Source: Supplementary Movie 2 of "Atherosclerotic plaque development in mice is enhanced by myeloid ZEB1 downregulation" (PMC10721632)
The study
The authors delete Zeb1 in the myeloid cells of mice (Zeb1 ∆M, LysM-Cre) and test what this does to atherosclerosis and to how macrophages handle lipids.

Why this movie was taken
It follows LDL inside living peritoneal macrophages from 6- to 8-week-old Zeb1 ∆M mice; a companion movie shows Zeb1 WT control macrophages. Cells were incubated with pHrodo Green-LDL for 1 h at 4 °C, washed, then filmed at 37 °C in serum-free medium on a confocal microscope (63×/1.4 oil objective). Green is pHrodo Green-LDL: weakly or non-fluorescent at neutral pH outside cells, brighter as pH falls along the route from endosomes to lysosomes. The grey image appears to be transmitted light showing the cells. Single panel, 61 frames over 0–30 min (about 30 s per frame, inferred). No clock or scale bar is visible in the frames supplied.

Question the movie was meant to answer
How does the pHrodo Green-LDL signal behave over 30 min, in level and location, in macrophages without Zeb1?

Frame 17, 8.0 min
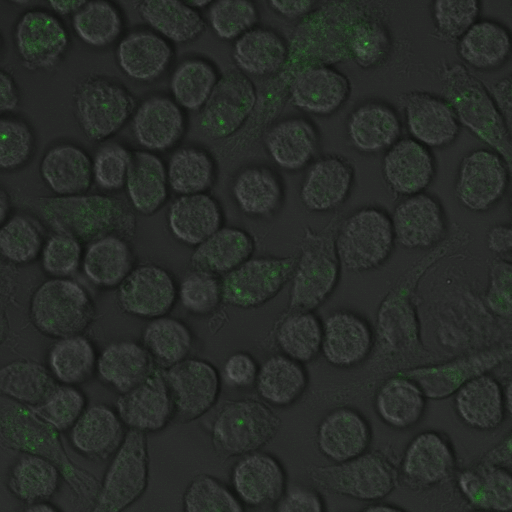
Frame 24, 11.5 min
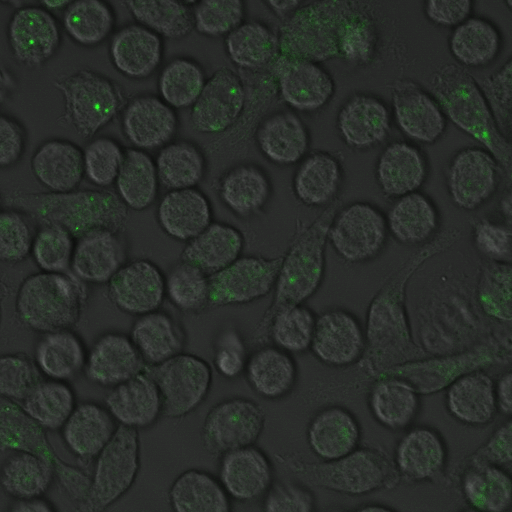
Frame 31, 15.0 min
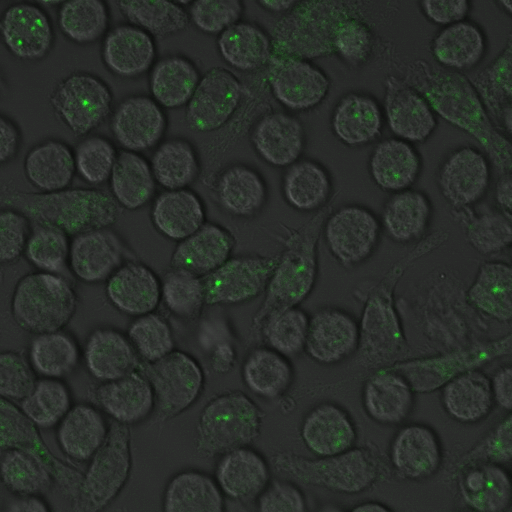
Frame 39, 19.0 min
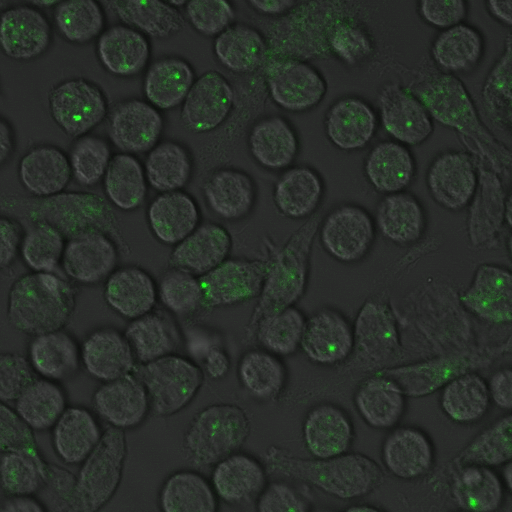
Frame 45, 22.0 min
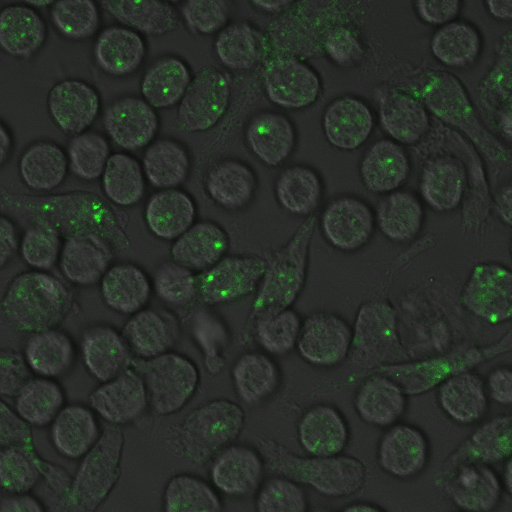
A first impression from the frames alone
Some early-loading cells lose signal lastingly, so the population plateau may hide staggered rise-and-fall pulses. Frames: the flat cell below centre shows a strong punctum from about 8 to 11 min, two or a short row at 13.5-15 min, then softens and stays faint from roughly 23 to 30 min. The early responder ends as fine speckle and the elongated neighbour also fades, while late-starting cells right of centre are still gaining. Unlike the 30 s flickers in the notes, these declines last minutes. Inference: each cell may have its own pulse of acidified LDL followed by dispersal, secretion, neutralisation or loss of fluorophore, and the plateau would be gains balancing losses. The central spindle cell, early but bright at the end, is a counterexample, so this is a hypothesis about a subset.

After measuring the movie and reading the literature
Some cells dim, but no general LDL pulse
In one film, between 1 and 9 of about 35-39 macrophages (depending on how it is counted) lose much of their bright LDL signal from the single imaged slice, but 9 of 14 early-loading cells are still gaining at the end, so the film does not show that each cell has its own rise-and-fall pulse, and why the few cells dim is unknown.

Macrophages chilled with LDL and then warmed carry it into acidic compartments, where pHrodo Green brightens. The first reader saw some early-loading Zeb1-deleted cells dim again and proposed that each cell has its own pulse, with the population plateau a balance of gains and losses.

The decisive tests, a z-stack and a pH-insensitive second dye, cannot be run on these files. So what is seen is signal leaving one optical plane; why it leaves is untested.

I tracked 57 cells. At my main setting 8 of 37 loaded cells finish below 60% of their rise, against 0-3 expected from steady rise plus the film's own noise. That count is fragile: from 1/34 to 9/39 over 32 settings.

The named cells are weaker examples than described. The flat cell holds its total signal until about 26 min and keeps a punctum to 27 min; it collapses in the last two minutes as it shrinks and its rim darkens. The elongated cell also falls only in the last 4 min. The upper-left cell does fade from 14 min; part is clipping at the edge, but the loss survives area correction.

The pulse idea fails in this film. Aligned to first punctum, signal rises over 21 min; 9 of 14 early cells gained over the last 10 min. Losers were 4 of 14 early and 4 of 23 later cells. Eight cells dipped deeply and recovered. The partial offset of gains by losses in the last 4 min is real but brief.

My own alternative was also tested and came out mixed. Apart from a darker rim, losers do not differ in transmitted light from other cells. I therefore put depth sampling at about 0.5, genuine loss in a minority at about 0.4, general pulses at about 0.05. Simple bleaching is unlikely: a diffuse reference cell is nearly steady.

Wild-type cells dim more often, 8 of 15, at every setting, though not significantly with the shortest endpoint. One giant wild-type punctum vanishes within about a minute and stays gone, just after a focus fault. This could mean wild-type cells clear the signal and deleted cells retain it, but one film per genotype cannot carry that.

The nearest result is in the source itself: population DiI-oxLDL fades faster in wild type. Its pHrodo plot, Figure 4e, has unlinked dots and no single-cell falls. What is left as new is small: individual pHrodo-LDL traces can fall during a film.

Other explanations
1. Real loss of acid LDL signal in a minority (dispersal, neutralisation, exocytosis, dye degradation): about 0.4 as the main cause, raised after the shape test. For: losers exceed the noise null at the setting tested; cell 1 turns puncta into speckle and stays low after area correction; most losers show no clear shape change. Against: not enriched among early loaders; fragile count. Which route is untested.
2. Staggered pulses across the population, with the plateau as their balance: about 0.05. For: partial offset in frames 52-58. Against: aligned rise and 9 of 14 early cells gaining.
3. Bleaching or global defocus in the Zeb1 ∆M film: about 0.05. Against: a diffuse green cell used as a bleaching readout stays at 11.4 at the start and 9.8 at the end with no steady fall after 4 min; neighbours brighten together; sharpness is flat apart from frame 17. Intensity-dependent bleaching of puncta is not excluded, but the brightest spindle cell rises from 7.5k to about 40k.
4. Saturation (up to 214 pixels at or above 250) hides gains and does not create losses.

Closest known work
Nearest opened: the source, PMC10721632: population DiI-oxLDL falls over 10-60 min, faster in wild type. Same: LDL-type cargo signal is lost from these macrophages. Differs: constitutive dye, oxLDL, fixed cells. Left as new: only that individual pHrodo-LDL traces can fall within a live film, cause unknown.
PMC12570321 (ApHID, opened at passages): commercial pH probes can degrade; pHrodo Green pKa 6.5; lysosomal pH stable over 75 min in J774 cells. Makes dye loss plausible and a spontaneous pH pulse less so. Differs: dextran, no LDL.
PMC12377716 (Stx2, opened at passages): pHrodo zymosan brightens from 30 to 60 min in control macrophages; different cargo and times.
PMC9302974 (opened at passages): stochastic phagosome acidification; heterogeneity, not LDL decline.
PMC2932722 (opened at passages): oxLDL reaches lysosomes; no per-cell time course in the passages.
PMC6314264 (opening only): lysosomal LDL oxidation raises lysosomal pH; aggregated LDL. PMC7764620 (opening only): lysosomal exocytosis review.
Nine searches returned no paper reporting onset-staggered rise-and-fall pulses of pHrodo-LDL.

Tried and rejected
Shape/focus test of losers: mostly negative, so my confidence in depth sampling was lowered from 0.7 to 0.5. Onset alignment: no decline in Zeb1 ∆M; in wild type the mean falls from 5185 at 15 min lag to 2208 at 18 and 2851 at 21, but with n = 13, 9 and 5 and frame 45 intervening; 7 of 9 early wild-type cells fall over the last 10 min, which goes the reader's way in the other genotype. Onset against fractional change: rejected as evidence because of the baseline; absolute change is null in Zeb1 ∆M but rho 0.47, p = 0.03 in wild type. Bleaching readout first failed in a check (script stopped), run in a check. Disk masks (radius 25 px) include background and neighbour signal and miss ends of elongated cells. Poorly tracked or early-exiting cells were excluded, including the wild-type giant-punctum cell, which was followed separately.

